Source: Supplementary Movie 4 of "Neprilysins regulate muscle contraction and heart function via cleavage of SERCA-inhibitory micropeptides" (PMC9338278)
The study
The authors change the level of the peptidase Neprilysin 4 (Nep4) in Drosophila heart and body wall muscle, and test what this does to muscle function, heartbeat and calcium handling.

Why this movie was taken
It is one of four representative heart recordings of adult flies: driver control, Nep4 overexpression, overexpression of a catalytically inactive Nep4, and nep4 knockdown. This one is the knockdown, labelled tinC-Gal4 > nep4 RNAi: the cardiac driver tinC-Gal4 expresses an RNAi construct against nep4 in heart cells. According to the methods, the heart (dorsal vessel) was filmed in one-week-old males, opened from the ventral side as a semi-intact preparation in artificial hemolymph, with a high-speed camera on an upright microscope (10x objective). Single greyscale panel of transmitted light; no fluorescent marker, so movement and changes in darkness are the signal. The recording is stated to last 30 s; no clock or scale bar is visible in the frames supplied.

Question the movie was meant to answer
How does the heart beat, in rate and regularity, when nep4 is knocked down in heart cells?

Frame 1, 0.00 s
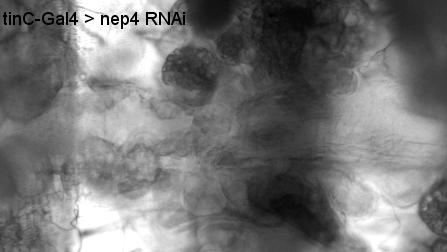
The fly heart is a muscular tube along the dorsal midline of the abdomen, its wall built from paired cardiomyocytes whose mostly circular myofibrils squeeze the lumen. It is myogenic: pacemaker activity triggers calcium entry and release from the sarcoplasmic reticulum, the wall contracts, and SERCA pumps calcium back so the tube can relax and refill through valved ostia. Nep4 cleaves peptides, and in other work it is linked to small peptides that inhibit SERCA. Losing it in heart cells could therefore let such peptides build up, slow calcium reuptake and disturb rate or rhythm; this recording tests the beat, not the calcium itself.

Here the heart runs lengthwise across the field, its lumen a pale channel between two darker, lobed borders, probably the heart wall with pericardial cells against it. Fine parallel fibres further along are likely the longitudinal muscle layer under the tube, while the dark, granular rounded bodies beside it are probably fat or pericardial cells. The lumen is clearly open in the close-up, which fits a relaxed or partly relaxed heart, but a single frame cannot fix the phase of the beat. No gross collapse of the tube is evident, and rate and regularity cannot yet be judged.

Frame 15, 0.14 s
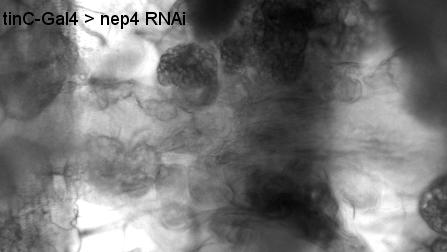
The heart contracts within about the first 0.05 s and is still largely drawn in at 0.14 s. In the opening frame the granular cell was already displaced along the axis and the lumen only partly open, so that frame most likely caught the squeeze beginning rather than late relaxation. The small round cell beside one wall, probably pericardial, and the pale tissue along the opposite wall both move toward the midline. Opposed inward motion points to circular myofibrils squeezing the tube rather than the preparation drifting. A thin strand outside the wall becomes distinct, perhaps a suspending alary or connective fibre pulled by the moving wall. The longitudinal fibres blur as they shift, probably because the beating tube lifts or drops out of focus.

This speed implies a prompt calcium rise across the cardiomyocytes, so excitation and force generation still work after the knockdown. The lumen is narrowest near 0.06 s, and the granular cell slides back along the axis. By 0.12 s the walls have edged apart a little, so early relaxation may have begun, but a slowed SERCA reuptake cannot be judged until the tube has opened further.

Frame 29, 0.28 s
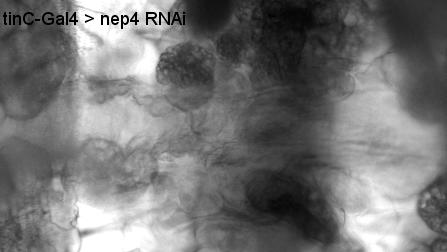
The heart now appears to relax. Soon after 0.14 s its two borders move apart and the lumen widens slightly, and on the lobed side a rounded cell, probably pericardial, moves away from the midline. Most of this happens by 0.16 s, with a small readjustment by 0.21 s. The wall also slides along the tube's axis, probably elastic recoil of its suspension as tension falls. The nearby ring-shaped cell fades as the tissue leaves focus, so not every change is true widening.

From 0.21 to 0.28 s the walls barely move, which fits a diastolic pause before the next pacemaker discharge. The tube stayed drawn in for roughly 0.1 s and then released quickly. That release requires cytosolic calcium to fall, mainly through SERCA in fly heart, so this beat gives no obvious sign of severely slowed relaxation. A milder delay could be missed without the control, and one beat cannot establish rate or rhythm.

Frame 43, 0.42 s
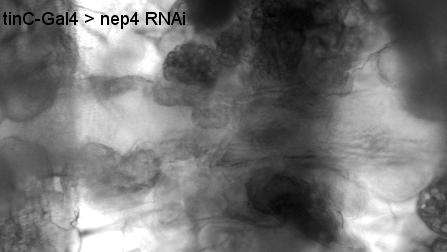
The heart rests open until at least 0.33 s, then shifts abruptly and is in a new posture by 0.42 s. The lobed wall and the opposite wall now lie farther apart, the lumen is a broader, clearer channel, about a fifth wider than at rest, and the granular cell, probably pericardial, has slid along the axis. A pale rounded body beneath that cell disappears and the longitudinal fibres sharpen, so the tissue also passes through focus.

This is unlikely to be relaxation. The lumen had already reopened by about 0.24 s and held nearly steady, which supports the still period as a diastolic pause, whereas this movement is sudden and mainly lengthwise. Nothing in a relaxed tube would make it jump open, so some other force probably acts on this segment. A neighbouring segment may have contracted, dragging this one along the axis and pushing blood into its still-relaxed lumen. That would make the shift the first sign of the next beat, but the neighbour is not visible and this segment has not yet closed.

The first release therefore stands as brisk, since opening was complete within about 0.2 s of the squeeze. Rate and rhythm still need several more beats.

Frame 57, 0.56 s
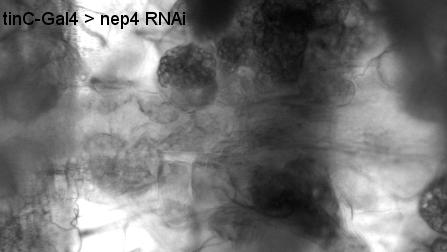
The heart contracts again, beginning after 0.42 s. By 0.47 s its two walls have closed on the lumen, and by about 0.54 s the channel is roughly half its stretched width. Cells on both sides move toward the midline, so circular myofibrils are probably shortening together after a new pacemaker discharge and calcium rise. A bright gap with thin struts sharpens outside the lobed wall, perhaps suspending fibres tensed as the tube draws in, though refocusing contributes.

The pale body beneath the granular cell returns and the longitudinal fibres blur, reversing the previous shift. The stretch seen at 0.42 s thus lasted less than about 0.1 s and led straight into closure, as expected if a neighbouring segment contracted just before this one. The still period before it was diastolic rest.

Measured from the first contraction, this gives an interval near 0.42 s, or about 2.4 beats per second. Two beats give one interval, so regularity remains untested.

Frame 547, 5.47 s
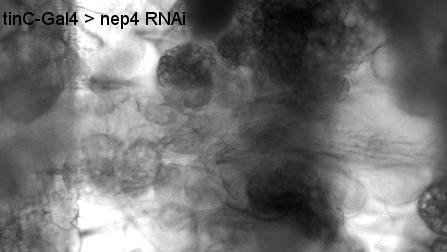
The heart is still beating with much the same stroke after about 5 s, and this cycle shows its phases clearly. The wall is drawn in at 4.91 s, releases by 5.05 s, then rests with an open lumen until about 5.33 s. At 5.40 s the granular cell slides lengthwise, the pale body beneath it vanishes and the lumen is at its clearest. By 5.47 s the lumen has narrowed again. The brief shift before closure may be blood or pull from a neighbouring segment that contracts first.

The order matches the second beat: rest, stretch, closure. Relaxation within about 0.14 s, followed by true rest, argues against severely slowed calcium removal, though calcium itself is unseen.

The beats have continued without a gap since the second one, at intervals of about 0.5–0.65 s and a mean near 0.55 s, or 1.8 per second. This is within the 1–3 Hz reported for denervated young wild-type hearts (PMC5459509), so the opening interval of 0.42 s was short. Pacemaker timing is slightly uneven, mostly through the length of the rest, but no beat is dropped. Unevenness of this size cannot by itself be tied to Nep4.

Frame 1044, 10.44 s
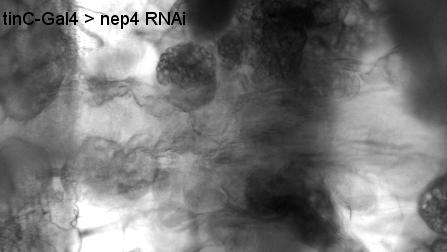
The heart is still running the same cycle at about 10 s, so the apparent widening since 5.47 s is only a difference in phase: it was closing then and is reopening now. The lumen rests open with almost still walls from about 9.95 to 10.16 s, then stretches to its widest at 10.23 s, just before the walls close by 10.30 s. This second clear pre-closure stretch supports filling or pull from a neighbouring segment that contracts first, though the wave itself is not visible here.

The circular myofibrils let go soon after: the lumen is reopening at 10.37 s and much wider by 10.44 s. Closure followed by release within about 0.14 s again argues against grossly slowed calcium clearance, but not against a mild delay.

The last two closures lie about 0.6 s apart, or roughly 1.6 beats per second. Since 5.47 s every interval has been about 0.5–0.7 s and none was dropped, so the rhythm is uneven but unbroken. One beat near 9.1 s differs: its closure is shallower, and the lengthwise slide is largest after the closure instead of before it. The excitation may have reached this segment from a different side in that beat, though a disturbed stroke could look the same.

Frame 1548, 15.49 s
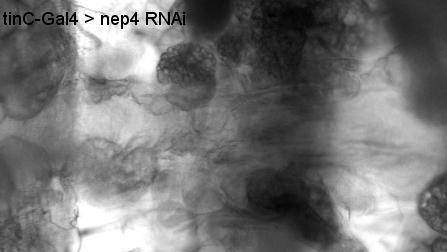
The heart is still beating at about 15 s, but it has slowed. The wall rests at 15.49 s in nearly the position it held at 10.44 s, so neither sustained contraction nor lasting dilation has developed in this segment. Its lumen is wide at 14.93 to 15.00 s, stretches further at 15.07 s as the tissue slips out of focus, then narrows by 15.14 s and is smallest at 15.21 s. The wall has largely let go by 15.35 s and scarcely moves afterwards.

This third clear pre-closure stretch makes it a regular part of the beat, probably a late filling pulse or pull from a neighbouring segment. Relaxation again takes about 0.14 s, so calcium clearance still looks adequate, though calcium is unseen.

Beats kept to about 0.6 s until 12.2 s. The next intervals are about 0.85, 1.15 and 0.95 s, so the rate falls from roughly 1.7 to about 1 per second. Each stroke keeps its size and speed, and the added time is spent in open-lumen rest. The circular myofibrils are therefore waiting for the next excitation rather than relaxing slowly, which points to a slowing pacemaker or to impulses that fail to reach this segment.

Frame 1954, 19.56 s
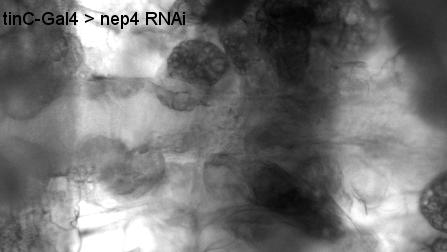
The heart has stopped beating for about 4 s. After the closure near 15.15 s no squeeze follows, and only at 19.56 s does a new movement begin. The lumen stays open throughout and slowly widens, by about a seventh, while the walls drift outward and the granular cell creeps along the axis. The stretched-looking posture at 19.00 to 19.49 s is thus reached gradually, and is not a pre-closure stretch that became stuck.

An open, widening lumen means that the circular myofibrils here are relaxed. The stop is therefore a diastolic arrest: the pacemaker has not fired, or its impulse has not reached this segment. A tube held shut by calcium that SERCA failed to remove would look the opposite, so this part of the heart gives no sign of contracture. Slow filling or elastic creep of the suspension could explain the widening.

The wall is not wholly quiet. From about 16.3 to 18.1 s it makes several slow, small shifts, some narrowing the lumen by about a tenth, while the body tissue at the field's edge hardly moves. They could be weak, failed beats or pulls from a segment or suspending muscle out of view. By 19.56 s the struts return and the lumen narrows slightly, so contraction is starting again. Whether Nep4 loss caused the arrest cannot be read from this heart alone.

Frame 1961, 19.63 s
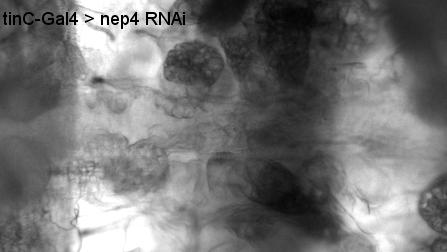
The heart now contracts, ending its long arrest. By 19.63 s the rounded cells on one wall and the lobed wall opposite have both moved toward the midline, cutting the lumen to roughly half its width at 19.56 s. Opposed inward movement is hard to explain by refocusing alone, so circular myofibrils are probably shortening after a new calcium rise. The bright gap and thin struts outside the lobed wall sharpen as they did in the first clear closure, again suggesting suspending fibres pulled by the wall.

The closure comes about 4.5 s after the last one, against about 0.6 s in ordinary beats. It is as fast and at least as deep as before, so the myofibrils, their calcium supply and the excitation that triggers it were intact through the arrest. What was missing was the trigger, which fits a silent pacemaker or a blocked impulse better than failing muscle. The irregular timing is clear, but one heart cannot assign it to Nep4 loss.

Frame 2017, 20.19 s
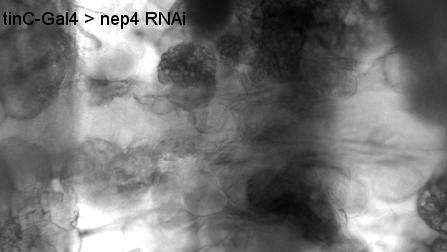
The heart relaxes and settles into ordinary diastolic rest after the delayed beat. Its walls are still drawn in at 19.72 s, with only slight early release, then move apart quickly so that the lumen is largely reopened by 19.82 s. The struts outside the lobed wall fade as tension on them falls, and the granular cell, pushed along the axis once more just after the closure, slides back. From 19.91 to 20.19 s almost nothing moves, a rest of at least 0.28 s, similar to earlier beats.

Release takes roughly 0.2 s from closure, perhaps slightly longer than before, but still brisk; probably SERCA clears enough calcium for full opening.

The lumen returns to its ordinary resting width, narrower than at the end of the arrest, so the extra widening was reversible. That fits slow stretch of a relaxed wall better than damage. The slide after closure reverses the usual order, as in the beat near 9.1 s. This beat may have started in or near this segment, with the neighbour following, though wave direction is not seen.

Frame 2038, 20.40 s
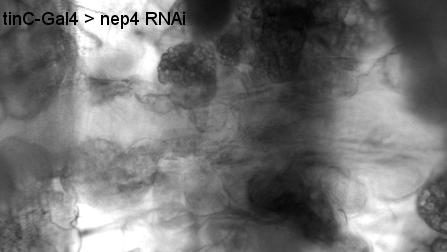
The heart is still in diastolic rest, and this rest is now clearly longer than in the ordinary beats. From 20.19 to 20.37 s the two walls scarcely move and the lumen stays open, so the circular myofibrils appear to remain relaxed. Counting from 19.91 s, the rest lasts about 0.46 s, against roughly 0.28 s near 5 s, so my remark that it resembled earlier beats was premature.

At 20.40 s the round cells flanking the tube soften and the granular cell shifts very slightly, with no narrowing of the lumen. This may be the start of the pre-closure stretch, but it is small and could be a minor focus change.

No new closure has come about 0.77 s after the last, so this cycle already exceeds the ordinary 0.6 s, though not the slowed beats that preceded the arrest. The tube is relaxed and open again, so late pacemaker firing or a failed impulse explains this delay most simply. The heart has restarted, but not yet at its former rate.

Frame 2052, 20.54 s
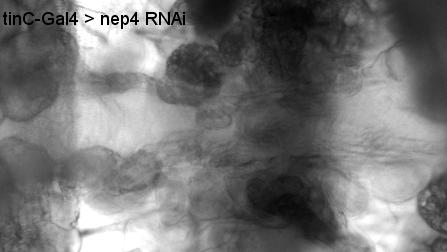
The heart leaves its long rest with a fast stretch rather than a squeeze. The wall is still until 20.47 s, so the slight softening I noted at 20.40 s was probably not the start of this movement, and the rest lasted at least 0.56 s. By 20.52 s the granular cell has slid along the axis, the pale body beneath it is hidden and the lumen is wide and clear. This posture persists at 20.54 s.

This is the posture of the pre-closure stretch. Its onset within about 0.05 s is too abrupt for slow passive filling, and sets it apart from the gradual widening during the arrest. More probably, a neighbouring segment has contracted, pulling this one lengthwise or pushing blood into it, though that segment is unseen.

This segment has not closed about 0.91 s after its last closure, so the cycle will be near 1 s or longer, as slow as the beats just before the arrest. The usual order, stretch before closure, seems to have returned.

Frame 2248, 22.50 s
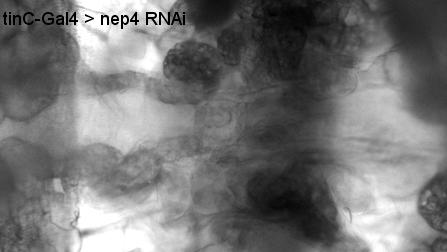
The heart has beaten twice more and is now entering its next pre-closure stretch. The stretch at 20.54 s led straight into a full closure at about 20.6 s. The tube then rested open and slowly widened for about a second, so the next squeeze came only at about 21.9 s, some 1.3 s after the previous one. Just before it, from about 21.7 to 21.85 s, the wall shifted and the granular cell slid opposite to its usual direction, perhaps a weak or misdirected impulse that preceded the full beat.

The walls are tightly drawn in at 21.94 and 22.01 s, so the circular myofibrils hold the lumen nearly shut for at least 0.07 s. By 22.08 s the lumen has largely reopened, and the walls then barely move until 22.43 s. This fast release again implies adequate calcium clearance in this beat, probably by SERCA.

By 22.50 s the granular cell has slid along the axis, the pale body beneath it is hidden and the lumen has widened, much as at 20.54 s. A neighbouring segment has probably just contracted, though it remains unseen. This rest lasted about 0.35–0.4 s, near the ordinary length. Rests vary widely while releases stay brisk, so the irregularity lies in when the next beat starts.

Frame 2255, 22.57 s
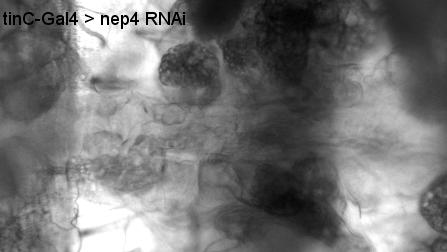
The heart now squeezes, ending a stretch of less than about 0.08 s. Closure is under way by 22.51 s and nearly complete by 22.56 s, when the lumen is roughly half its former width, and the posture holds at 22.57 s. Rounded cells on both walls move toward the midline as the granular cell slides back and the pale body reappears beneath it, so circular myofibrils are probably shortening after a prompt calcium rise.

Opposed notches in the two walls, broad in the stretched tube, shrink to narrow clefts with dark edges. These may be paired ostia whose lips meet to limit backflow, though infolded wall would look similar.

The previous closure was already present at 21.94 s, so this cycle lasted about 0.6 s, near the ordinary beats and half the one before it. Here the stretch leads straight into closure, as if this segment follows its neighbour after a short conduction delay. The heart can thus still fire at its former rate between much longer gaps, but nothing here shows whether Nep4 loss is responsible.

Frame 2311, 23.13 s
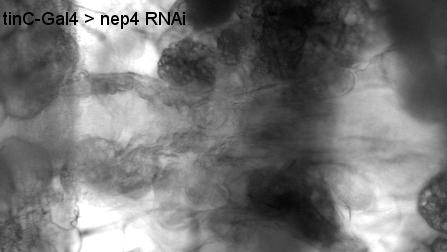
The heart relaxes from its squeeze and returns to diastolic rest. Its walls are still drawn in at 22.66 s, with only slight opening, then move apart quickly, so the lumen is largely open by 22.76 s. After that both borders, mainly the one beside the granular cell, keep creeping outward, widening the lumen by about a tenth by 23.13 s. This fits a fast loss of tension in the circular myofibrils followed by slow elastic recoil of the suspension or filling. The opposed notches broaden again, consistent with ostial lips parting to refill the lumen, though infolded wall remains possible.

From closure to near-full opening takes roughly 0.2 s, as after the delayed beat. Calcium clearance, probably by SERCA, is therefore adequate for full relaxation, but a mild delay cannot be excluded.

By 23.13 s no new squeeze has come about 0.6 s after the last, still near an ordinary cycle. The pale body has grown less distinct without an abrupt stretch, so its disappearance alone was a weaker sign of neighbour contraction than I implied.

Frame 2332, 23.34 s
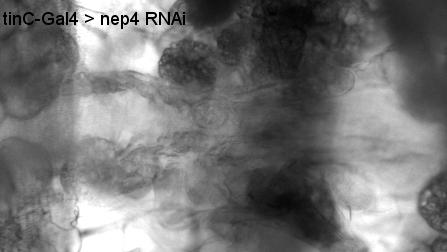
The heart stays in diastole, and this has become another prolonged cycle. The lumen remains open to 23.34 s with no inward squeeze, about 0.78 s after the closure seen by 22.56 s, against roughly 0.6 s in the ordinary beats. The circular myofibrils therefore seem to remain relaxed, so my remark that this cycle was near ordinary no longer holds.

The walls are not perfectly still. The lumen widens by a further few per cent as one wall creeps outward, and the granular cell and the wall beside it shift slightly along the axis while the wall texture softens. This is smaller and slower than the abrupt pre-closure stretch. It resembles the gradual widening during the first arrest, so gentle filling or elastic creep of a relaxed wall is likely, with slight refocusing as the wall moves.

With relaxation already complete, the delay most simply reflects a late pacemaker discharge or one that failed to reach this segment. Repeated long cycles strengthen the case for irregular timing, but not its link to Nep4.

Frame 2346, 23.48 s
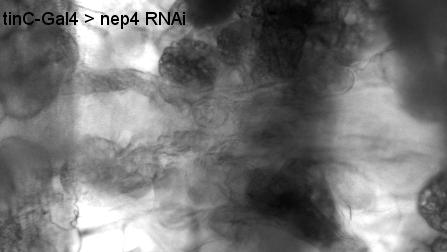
The heart remains in diastole, with no squeeze from 23.34 to 23.48 s. The lumen stays equally wide, the opposed notches stay broad and the granular cell holds its place along the axis. Only the wall texture and a thin strand farther along the tube change slightly, which is no more than a small focus shift could produce.

About 0.92 s has now passed since the last closure, longer than the ordinary cycle near 0.6 s. The circular myofibrils have probably been at low tension since about 22.85 s, so calcium removal is unlikely to be what holds up this beat. A late pacemaker discharge, or one that failed to reach this segment, still fits best.

The slight shift by 23.23 s has led to neither an abrupt stretch nor closure for about 0.25 s. That weakens a neighbour's contraction as its cause and favours gentle filling or elastic creep, though a weak, sustained pull remains possible.

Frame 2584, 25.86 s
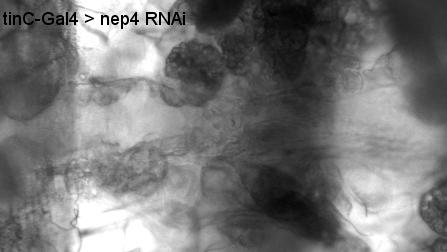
The heart has just ended a second long arrest. After the closure at 22.56 s no squeeze comes for about 3.2 s, until about 25.7 s. The lumen stays open throughout, widens a little more until about 24 s and then holds, about a quarter wider than just after the last release. Almost nothing else moves, without the slow shifts seen in the first arrest. A wide, quiet lumen means relaxed circular myofibrils, so this too is a diastolic arrest: the trigger is missing, and calcium removal is not what holds up the beat.

By 25.72 s the lumen has narrowed to roughly half as cells on both sides move inward, which fits circular myofibrils shortening together after a prompt calcium rise. The squeeze is partly released by 25.86 s, so calcium removal again looks adequate, probably by SERCA.

At 25.65 s the granular cell and wall shift only slightly, without the strong stretch seen earlier; the tube was already wide. The large lengthwise slide comes instead just after the closure, while the lumen is reopening, as in the beat that ended the first arrest. Both restarts may therefore begin in or near this segment, with the neighbour following, though the wave itself is not visible.

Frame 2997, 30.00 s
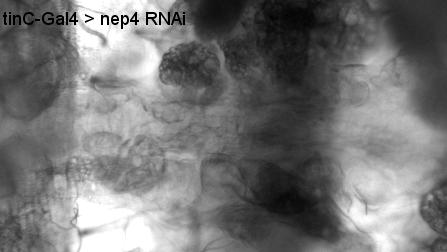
The heart ends the recording in an ordinary beat. Its walls are drawn in at 29.44 s and largely released by 29.58 s, and the lumen then rests open until 29.79 s. At 29.86 s the granular cell slides along the axis, its pale companion is hidden and the lumen is widest. The circular myofibrils then close the tube by 29.93 s and hold it to 30.00 s, in almost the posture of 29.44 s.

That gives a cycle near 0.55 s, about 1.8 beats per second, with a rest of only about 0.2 s. The stretch leads promptly into closure, which again fits a neighbouring segment contracting just before this one.

Since the second arrest the heart has beaten without another stop, at intervals of about 0.5–0.8 s. The first beats, near 26.4 and 26.9 s, are full, deep closures whose lengthwise slide still peaks late, as in the restart; by about 27.6 s the usual order, stretch before closure, has returned.

Stroke and release thus remain brisk to the end, while timing varied, with slowing, two arrests of more than 3 s and delayed beats among ordinary ones. This suggests impulse initiation or conduction falters more than calcium removal, but calcium was not seen and one heart cannot tie it to Nep4 loss.

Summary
The fly heart is a myogenic tube. Pacemaker activity raises calcium, circular myofibrils squeeze the lumen, and calcium removal, mainly by SERCA in other work, lets the suspended wall recoil and refill. In this segment an ordinary beat is a diastolic rest, usually a brief lengthwise stretch, closure to about half the stretched width, and release within roughly 0.14–0.2 s.

Until 12.2 s the heart beat without a gap every 0.4–0.7 s, on average about 1.7 times per second. It then slowed to intervals of 0.85–1.15 s and, after a closure near 15.15 s, stopped for about 4.5 s. A closure at 19.63 s ended this arrest. Three beats followed at intervals of about 1.0, 1.3 and 0.6 s, then a second arrest of about 3.2 s, from 22.56 to 25.7 s. Beating resumed at 0.5–0.8 s intervals to the end. In both arrests the lumen stayed open and slowly widened, so the heart stopped in diastole.

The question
This heart beats at a near-normal rate when active, but irregularly: 37 beats in 30 s, with two diastolic arrests. The companion recordings give the contrast. The driver control makes 46 beats, every 0.58–0.76 s, with no pause. The inactive-enzyme heart makes about 50, every 0.53–0.66 s. The Nep4-overexpressing heart makes only about 15, with one pause of about 18.5 s. Raising or lowering Nep4 thus goes with rhythm failure in these recordings, while adding an enzyme without activity does not. Even before its first arrest the knockdown heart was less even than the control, with interval variation of about 12% against 6%.

Strokes and releases stay brisk, and each beat's movement lasts no longer than in the control (about 0.3 against 0.35 s). The defect shows in when beats start more than in relaxation. In other work Nep4 cleaves the SERCA inhibitor sarcolamban (PMC13344947), and cardiac loss of SERCA function causes dilation and poor function rather than a rate change (PMC3789689). Disturbed calcium handling in pacemaker cells remains possible, but calcium was not seen. One heart per genotype illustrates the effect without proving its cause.

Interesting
The first arrest was preceded by slowing and contained several slow, small wall shifts between about 16.3 and 18.1 s; the second came after an ordinary beat and was almost motionless. The shifts might be failed beats, or pulls from tissue out of view. I am confident of the timing and unsure of the cause. Electrical recording during an arrest would show whether the pacemaker is silent or its impulse is blocked.

The lengthwise stretch before closure is normal: tissue beside the control heart also slides along the axis just before closure, probably pulled by a neighbour contracting first. In the knockdown the order changes in the beats that end both arrests, in the next two after the second, and in a shallow beat near 9.1 s, where the slide peaks after closure. Such beats may start elsewhere and travel the other way. Confidence is moderate in the order and low in the cause. Filming several segments at once with a calcium reporter would test it.

